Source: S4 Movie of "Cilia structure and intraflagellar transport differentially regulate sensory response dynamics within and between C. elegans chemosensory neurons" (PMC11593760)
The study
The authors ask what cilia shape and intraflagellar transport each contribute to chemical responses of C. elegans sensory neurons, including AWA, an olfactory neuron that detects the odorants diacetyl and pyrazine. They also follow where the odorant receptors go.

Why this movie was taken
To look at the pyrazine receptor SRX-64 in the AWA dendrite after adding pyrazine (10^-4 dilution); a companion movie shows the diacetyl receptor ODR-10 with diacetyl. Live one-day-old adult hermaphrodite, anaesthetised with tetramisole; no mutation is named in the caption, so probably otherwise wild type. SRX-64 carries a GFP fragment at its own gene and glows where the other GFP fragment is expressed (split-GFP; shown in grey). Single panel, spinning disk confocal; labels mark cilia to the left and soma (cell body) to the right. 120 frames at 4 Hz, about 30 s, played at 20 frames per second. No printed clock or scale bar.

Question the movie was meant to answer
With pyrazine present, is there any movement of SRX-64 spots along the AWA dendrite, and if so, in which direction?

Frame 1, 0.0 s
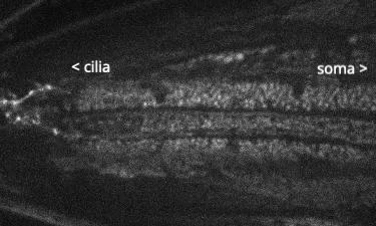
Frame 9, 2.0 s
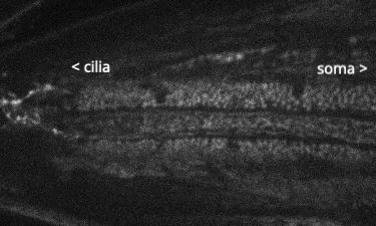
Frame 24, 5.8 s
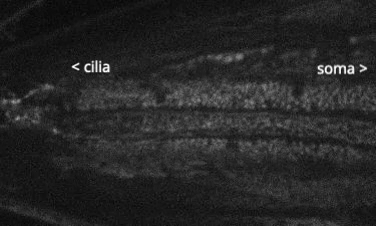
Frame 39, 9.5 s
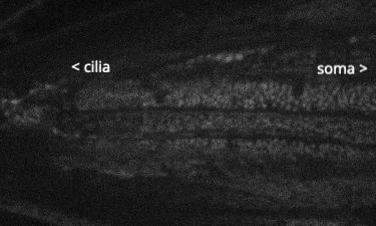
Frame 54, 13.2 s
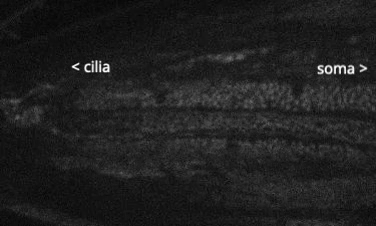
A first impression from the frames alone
SRX-64 shows no directed dendritic traffic with pyrazine present, while ODR-10 is reported to travel soma-ward in diacetyl. Frames: no spot can be followed toward cilia or soma, and the spots at both probable cilium bases keep their places while they dim. My earlier summary recorded bright, mostly soma-ward ODR-10 spots in the companion movie. Inference: one neuron may handle two odorant receptors differently, for example ligand-driven endocytosis and dynein or kinesin retrieval for ODR-10 but retention of SRX-64 in the ciliary or periciliary membrane. Alternatives are that SRX-64 is too scarce in the dendrite to see, that retrieval was finished before or begins after this 30 s window, or that the dendrite is out of focus. Only about the first 10-15 s are bright enough to count.

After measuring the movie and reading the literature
Pyrazine receptor shows no visible traffic along dendrite
In one movie of one worm with pyrazine present, no pyrazine-receptor spots could be followed along the smell-neuron dendrite in 30 seconds, whereas in the companion movie the diacetyl receptor with diacetyl runs mostly toward the cell body; the paper already reports and plots this contrast.

What cannot be tested comes first. There is one SRX-64 movie of one animal, with no dendrite marker, no swapped odour and no manipulation of shedding or retrieval. The mechanism is therefore untested here. One measurement also went against the reading: a ventral line, away from the process followed from the lower base, scored above its shuffled control in the cilia-ward direction (6.80 against 5.41). It persisted on retest, but as a weak diffuse patch without a track. One of the six dendrite lines was borderline, and small changes in the cilium and base are not excluded.

AWA senses diacetyl through ODR-10 and pyrazine through SRX-64. The first reader saw no SRX-64 spots travelling along the dendrite with pyrazine. That holds: no followable track on 6 of 6 candidate lines, five of them below the 95% control level. The two base spots stay within about 1 pixel while fading. In the companion movie, 48 of 64 ODR-10 track segments run toward the soma.

The negative has power. Artificial tracks of 6 grey levels were always found; those near 2 were mostly missed. I also ran the brightness test that the first reader named as a possible refutation. Real ODR-10 traffic, added to three SRX-64 dendrite lines at 10% to 100% of its displayed brightness, was detected in 42 of 42 cases. A simple twofold brightness difference does not explain the absence, although display scaling is unknown and rarer carriers could still be missed.

Faint blobs moving at the upper left lie beyond the worm's outline and are probably not receptor.

The source paper reports exactly this. Its text contrasts the two receptors and cites these movies. Fig 5F gives 91% of animals moving for ODR-10 with diacetyl and 90% still for SRX-64 with pyrazine, n at least 20, with still odour-free controls. Figs 2 and 4 place both receptors in wild-type cilia. S1 File lists both tagged receptors with the same reporter array.

Different handling of the two receptor-odour pairs is the best reading, about 65%. It does not show that pyrazine changes SRX-64, which is also still without it. Whether SRX-64 is shed, as the authors propose, or retained, as the first reader suggests, cannot be told from this movie. The nearest outside paper read, PMC8492061, shows receptor export to glia but not SRX-64 or odour effects. The finding is sound but published, so interest is low.

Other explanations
(1) SRX-64 carriers too dim or too rare, about 15%. For: ciliary SRX-64 is roughly half of ODR-10 in Fig 5C by eye; tracks below about 4-6 grey levels escape. Against: ODR-10 traffic scaled to 10-50% is still detected in S4, and S4 appears displayed brighter (pharynx net 75 vs 45). Limit: different animals and unknown display scaling; scaling amplitude does not model fewer carriers.
(2) Dendrite out of focus or not on the lines tested, about 10% for this animal. For: no marker channel, although the listed SRX-64 strains carry an AWA TagRFP marker, MKS-5 or myr. Against: bases and a short proximal process are in focus.
(3) Retrieval before or after the 30 s window, about 10%. The delay between odour and recording was not found in the text searched.
(4) Bleaching hides late traffic: unlikely, injected tracks recovered at frames 40 and 80.
(5) Anaesthetic stops all transport: unlikely, ODR-10 moves in S3 and the general imaging Methods use tetramisole.

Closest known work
PMC11593760 (source, opened): the same observation and the same contrast, with odour-free controls; nothing is left as new except my detection limit and brightness-matched test. PMC8492061 (passages read): vesicle export of sensory receptors to glia, with SRBC-64 localised to cilia/PCMC and not exported in the passage seen; supports receptor-specific fate but does not test SRX-64 or odour. PMC3945108 (passages read): outbound delivery of ODR-10 to AWA cilia, not odour-driven return. PMC9433090 (keyword search, no match): AWA receptor expression.

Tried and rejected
Faint blobs at the upper left move rightward (9.73 vs null95 5.40) but lie between the worm's outline and an outer edge, so they are probably outside the animal (inference). Ventral cilia-ward score above null: retested with offsets, sub-stretches and run lengths; statistically persistent but no continuous track, so not called traffic and not fully explained. Whole-path injection was unreliable because fading cilia dominated the score; redone on dendrite-only paths. The sweep null used fewer lines (18) than the sweep (104), so its excess is not a clean test. Drift, repeated frames and saturation are not the cause.

